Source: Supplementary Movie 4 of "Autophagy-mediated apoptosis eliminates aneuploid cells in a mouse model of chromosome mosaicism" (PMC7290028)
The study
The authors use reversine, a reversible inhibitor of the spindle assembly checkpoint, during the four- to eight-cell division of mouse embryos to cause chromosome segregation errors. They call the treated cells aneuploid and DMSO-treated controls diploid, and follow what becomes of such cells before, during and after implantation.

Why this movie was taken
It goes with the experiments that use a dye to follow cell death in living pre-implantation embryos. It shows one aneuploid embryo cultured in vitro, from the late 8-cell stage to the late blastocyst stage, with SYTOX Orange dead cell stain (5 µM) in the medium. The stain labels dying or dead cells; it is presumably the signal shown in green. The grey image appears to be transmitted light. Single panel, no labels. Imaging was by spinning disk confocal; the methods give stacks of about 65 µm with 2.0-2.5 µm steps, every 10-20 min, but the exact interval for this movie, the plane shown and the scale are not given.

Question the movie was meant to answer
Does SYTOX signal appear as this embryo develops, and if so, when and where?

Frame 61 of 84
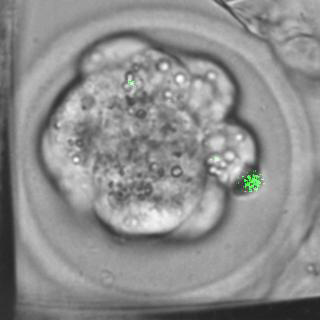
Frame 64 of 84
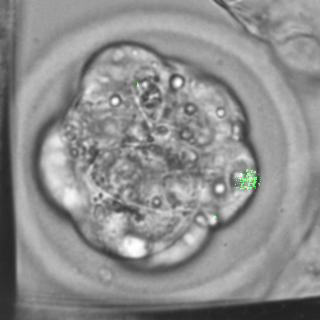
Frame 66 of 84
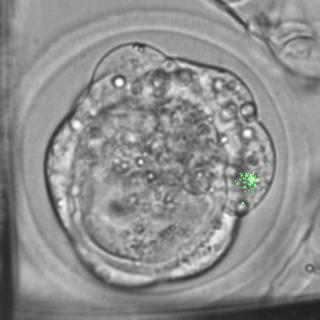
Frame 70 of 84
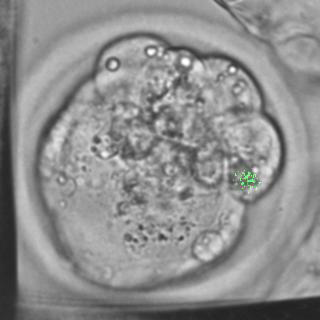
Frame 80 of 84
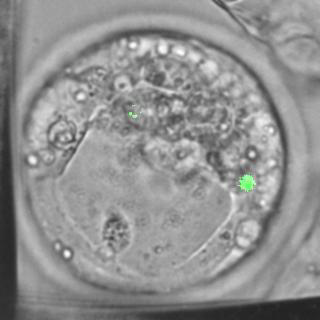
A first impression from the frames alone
An outer trophectoderm cell may take up a long-dead polar body or fragment after the blastocyst collapses. Seen: the stained body sits against the outer surface of a lobe at 61-62, overlaps that cell's margin at 64, lies inside its outline at 65-66, is in a dark-edged rounded compartment beside a clear vesicle at 67-69, and is near the cavity-side base of the outer layer at 79-84. It had stayed at the embryo margin through most of the earlier movie. Known: trophectoderm can engulf dead cells (PMC8085119, cited in the notes). Inference: collapse slackens and thickens the outer cell, which may then fold over and engulf debris that had been pressed under the zona. Collapse could thus create a window for clearing perivitelline debris. Overlap in depth could imitate this.

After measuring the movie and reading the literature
Dead body seen inside embryo layer after collapse
In one mouse embryo, a long-dead stained body at the edge of an outer cell came to lie well inside the cell layer's outline after the blastocyst collapsed, but the same body had looked equally deep once before and then returned to the edge, so the movie does not show that a cell swallowed it.

What the claim needs, and how it fared. To say that collapse let an outer cell take up a dead body needs: proof that the body was outside before; proof that it is inside a cell after; and repeats. The first came out against the claim. The second cannot be settled without the z-stack or a membrane label. The third cannot be run: this is 1 body in 1 embryo, and the 3 other movies lack the stain, transmitted light and a collapse within a zona.

Seen. The body is stained from frame 1 and about 7 um wide. In the paper's stills it is first at the left of the embryo, later at the right, and never arrowed, which suits a loose polar body or fragment (inferred). The blastocyst collapses between 60 and 61. At 61-63 the body sits on the outer edge of a rounded outer cell, by 65 inside that outline, 21 px inside by 67, and 37 px (about 15 um) by 82. Focal plane jumps, but the shift appears in both plane classes. The body hardly moves; the rim moves out past it.

Against new uptake. The same measure gives 38 px at frame 22, long before, and the body is then back within 9-12 px of the rim at 29-54 and on the rim at 62. So looking deep inside is not by itself entry. Further, a dark crescent, taken by the first reader as enclosure after collapse, already lies beside the body at 54-60, and at 59-60 the body is 18-22 px inside the outer line, although the plane changes at 57-59. My depth test by stain brightness was inconclusive, and several rim fits failed, so 61 and 63-66 rest on the eye.

For it. Bright stain with a crisp rim at 75, 82 and 84, and no return outside by the end.

My order: overlap or pressing-in (36%), lodged before collapse (33%), new uptake (22%), two bodies (9%). The mechanism (slack, folding outer cell) is untested.

In print. Trophectoderm uptake of dead cells is known from fixed mouse blastocysts (PMC8085119, opened). The source paper reports epiblast engulfment, and its SYTOX plots count only inner cell mass cells. What would be new is the link to collapse, which this movie does not establish. Orthogonal views at frames 14-24 and 50-84 of the original stack would decide.

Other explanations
1. Already lodged in or between outer cells before the late collapse, about 33%. For: dark crescent beside it at 54-60; 18-22 px inside the rim at 59-60; a bright droplet up and to the right, between it and the outer line, at about 50-60. Against: at 62 it is centred on the rim (1 px) with no cell outline visible outside it; at 29-54 it lies only about one radius inside the rim; plane change at 57-59.
2. New uptake after collapse, as the first reader proposed, about 22%. For: shift in both plane classes; no return by 84. Against: the earlier inside-and-back episode gives the same depth; compartment predates collapse; no cup or fold resolved; no membrane label; one event.
3. Different bodies before and after collapse, about 9%. The centre jumps 44 px in y from 60 to 61, but only one large stained body is seen near this site.
4. Plane jump or drift as sole cause of the shift: largely excluded.

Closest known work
PMC8085119 (opened, passages): fixed mouse blastocysts; 20-26% of TUNEL-positive nuclei internalised by neighbours, in both inner cell mass and trophectoderm; about 9.5% extruded to the cavity or perivitelline space; electron micrograph of a dead cell in a trophectoderm cell. It cites bead uptake by mouse and human trophectoderm (its refs 10, 11, not opened). Same: trophectoderm takes up dead material. Differs: fixed, no corpse history, no collapse; says cells that escape into lumina avoid phagocytosis. Left as new, and unproven: uptake from the outer side, timed by collapse.
PMC9337984 (opened, passages): mouse second polar body may survive 3 days; no uptake in the passages seen.
PMC7290028 (source, opened): epiblast engulfment only.
PMC7813684 (search opening only): fragments persist in the perivitelline space of bovine expanded blastocysts.
PMC10310642, PMC8356461 (search opening only): debris left in the zona of human blastocysts.

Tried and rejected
Stage drift as cause: rejected. Plane jump as sole cause: rejected by same-class pairs. Stain brightness as depth test: no correlation, inconclusive. Fitted-rim test over the whole movie, run as the missing check: came out against first-time entry, 38 px at 22 and back to 9-12 px at 29-54. Compartment as a phagosome formed after collapse: weakened by the crescent at 54-60. Embryo diameter by segmentation leaked into zona and mesh; discarded. Collapse at 60 to 61 rests on the frames. Rim fits failed in the frames listed above. Symmetric specks about 28-30 px beside the body in early frames are likely pinhole ghosts (inference). Not possible here: orthogonal views, membrane or lysosome label, diploid control, a second embryo.

